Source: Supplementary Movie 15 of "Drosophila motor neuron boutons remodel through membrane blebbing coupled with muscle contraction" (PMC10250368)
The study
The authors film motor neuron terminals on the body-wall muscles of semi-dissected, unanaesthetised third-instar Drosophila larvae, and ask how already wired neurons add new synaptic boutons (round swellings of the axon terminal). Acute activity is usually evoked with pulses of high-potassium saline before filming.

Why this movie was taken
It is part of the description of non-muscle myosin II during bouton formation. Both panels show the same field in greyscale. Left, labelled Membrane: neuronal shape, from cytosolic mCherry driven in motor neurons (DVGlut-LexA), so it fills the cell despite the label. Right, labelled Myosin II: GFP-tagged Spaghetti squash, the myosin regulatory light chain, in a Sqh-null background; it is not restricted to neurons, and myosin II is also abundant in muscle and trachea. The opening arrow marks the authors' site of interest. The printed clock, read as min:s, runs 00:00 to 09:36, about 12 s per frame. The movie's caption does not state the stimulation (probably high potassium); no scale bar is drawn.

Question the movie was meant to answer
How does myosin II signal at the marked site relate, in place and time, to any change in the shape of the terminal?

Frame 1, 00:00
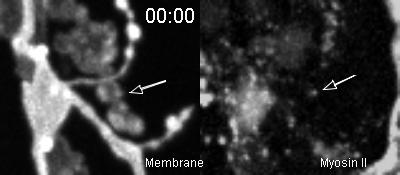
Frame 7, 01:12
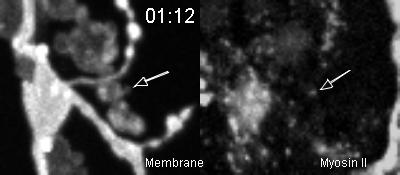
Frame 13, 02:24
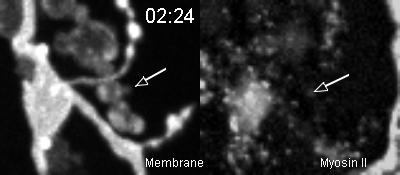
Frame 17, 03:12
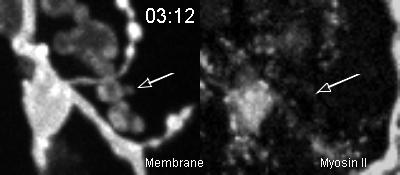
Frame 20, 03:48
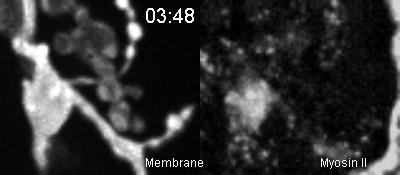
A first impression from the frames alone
A Sqh punctum marks the future budding side before any outgrowth and stays behind the base afterwards. Seen: the parent bouton contains a small Sqh punctum at 00:00, before the first faint bulge at 00:24-00:36. It is at the same place and of similar brightness from 04:12 to 09:36, while the bud grows to several times its area. It does not travel with the bud, form a ring at the neck, or track growth rate. It cannot be followed between about 01:36 and 04:00, when other structures also faded with drifting depth. Known: myosin can gather in the cortex before blebs in other cells. Inference: this may be a lasting site that biases where the bouton buds, rather than a contractile burst that ejects the bud. It could equally be muscle myosin lying over or under the bouton.

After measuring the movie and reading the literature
Fixed myosin spot sits beside a future bud
In one filmed event a myosin spot overlies the nerve swelling before it buds and is at the same place afterwards, as the authors reported, but the spot is lost from view just as the bud forms and the movie cannot show that it is inside the neuron or chooses the site.

Whether this spot is in the neuron, and whether it biases where the bouton buds, cannot be tested in these movies. What can be tested is one event.

In it the first reader saw something real. In the opening frames a compact Sqh-GFP spot lies over the parent bouton, with contrast of 80-88 grey levels against noise near 7. It is there at 00:00, before the first bulge at about frame 3. From frame 26 to the end it has nearly the same brightness (79.7 against 84.5) and lies within about two pixels of its first position, while the bud grows from about 1,030 to 2,370 pixels. It does not follow the bud, ring the neck or track growth. It is about ten pixels behind the neck, so 'base' is generous.

The important interval is blind. By frames 20-21 the spot is at noise. It is back at frame 22, in the same 12-second step in which the left strip and a neighbouring bouton jump back. Refocusing is the natural reading, but not a closed case: the parent bouton barely dimmed and another Sqh spot never faded, so real loss remains possible. Coincident return is unlikely (about 2% locally), yet only 4 of 16 faded spots returned to their place. One lasting object is likely, not proven.

Sqh is expressed in every tissue, and myosin II is on both sides of this synapse. In Movie 16 a spot again predates the bud, but it starts four to seven pixels outside the terminal outline, stays almost still while the terminal shifts, and is then covered by the new bouton. Against a fully fixed structure, it shifts several pixels later. In Movie 15 the spot overlaps the neuron from the start, but projection could do that. A random half-bouton box holds a comparably bright spot in 6-15% of placements, and both events were chosen as examples.

The finding is in the source paper. The caption names a punctum preceding bouton formation; Fig. 4f says MyoII persists at the base; the text reports base puncta at 35% of new boutons, unchanged content during growth and a possible weak spot. Supplementary Fig. 16a plots the fall and the sudden jump. Myosin clusters at future bleb sites are known in Dictyostelium, with a control.

What remains is a caution that the jump is probably refocusing, and a weak lead from one event that myosin outside the neuron may lie at a budding place.

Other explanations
1. Muscle or other extraneuronal myosin in projection, about 50%. For: Sqh is in all tissues; myosin II is pre- and postsynaptic here (PMC2853426); the paper's analyses use maximum projections of z-stacks. In Movie 16 (1 event) the spot begins 7.3 px outside the terminal outline (4.1 px with a looser threshold; mCherry there 11.5, background 6.3), the terminal shifts 4.7 px by frame 81 and the spot 0.7 px, and mCherry at the spot exceeds 100 once the bud covers it. Against: by frame 181 that spot has itself shifted 3.4 px down and 5 px across, after the bud covers it, so it may be attached to the terminal then or be replaced. In Movie 15 the spot overlies mCherry signal from frame 1 (92.7). Its motion (1.45 px; parent 0.2, Sqh field 2.25) is nearer the Sqh field but near the channel error, so undecided.
2. True release at bulge onset and re-formation, about 15-20%. For: the fade starts around frames 6-9 with the bulge present, while the parent and the spot at (92,124) stay bright. Against: re-formation would have to coincide with the one-step refocus.
3. Two different spots before and after, about 20%: low coincidence chance, but only 4 of 16 faded spots returned.
4. Chance alignment with the bud-facing half: a random 12 x 20 px half-bouton box holds a spot above threshold 50 in 6% of placements in the dark area, 11% over the field, 15% on the crowded left; at the lowest threshold 15-68%. One chosen event cannot decide.
5. Noise or compression artefact: rejected.

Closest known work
Nearest: PMC10250368 (source, opened): same movie, same spot, same persistence and the same weak-spot idea. Left as new: only the caution about the focus gap, and the position of the Movie 16 spot.
PMC9037949 (opened, passages): Dictyostelium; a myosin cluster at the cell front in 78% of blebs, about 72% of those at or next to the bleb; myosin accumulates before initiation. Same idea with a statistical control; different cell type and faster timescale.
PMC7588466 (opened, passages): zebrafish germ cells; an actomyosin-rich front defines a bleb-prone region. Broad zone, not a spot.
PMC2853426 (opened, passages): myosin II is pre- and postsynaptic at the fly junction; supports the muscle rival; no budding result in the passages read.
PMC6709223 (opened, passages): acute fly bouton budding; no myosin match found.
The source also cites GFP-Moesin spots at bouton growth sites (its ref. 14; not opened).

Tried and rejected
Cross-registering channels on the big bouton gave correlations of only about 0.2; the new bud's haze gave 0.54 within 2-3 px. Readings under the drawn arrows were discarded. Spot against growth or growth rate: no relation. The field-wide recovery test (4 of 16) went against easy persistence but includes arrowheads. Noise, compression and lasting bleaching rejected: contrast recovers to 94% of the start. Movie 16 as a clean neuronal repeat: rejected, since its spot starts outside the outline; correcting its estimated channel offset (3-4 px in y) puts it further out.

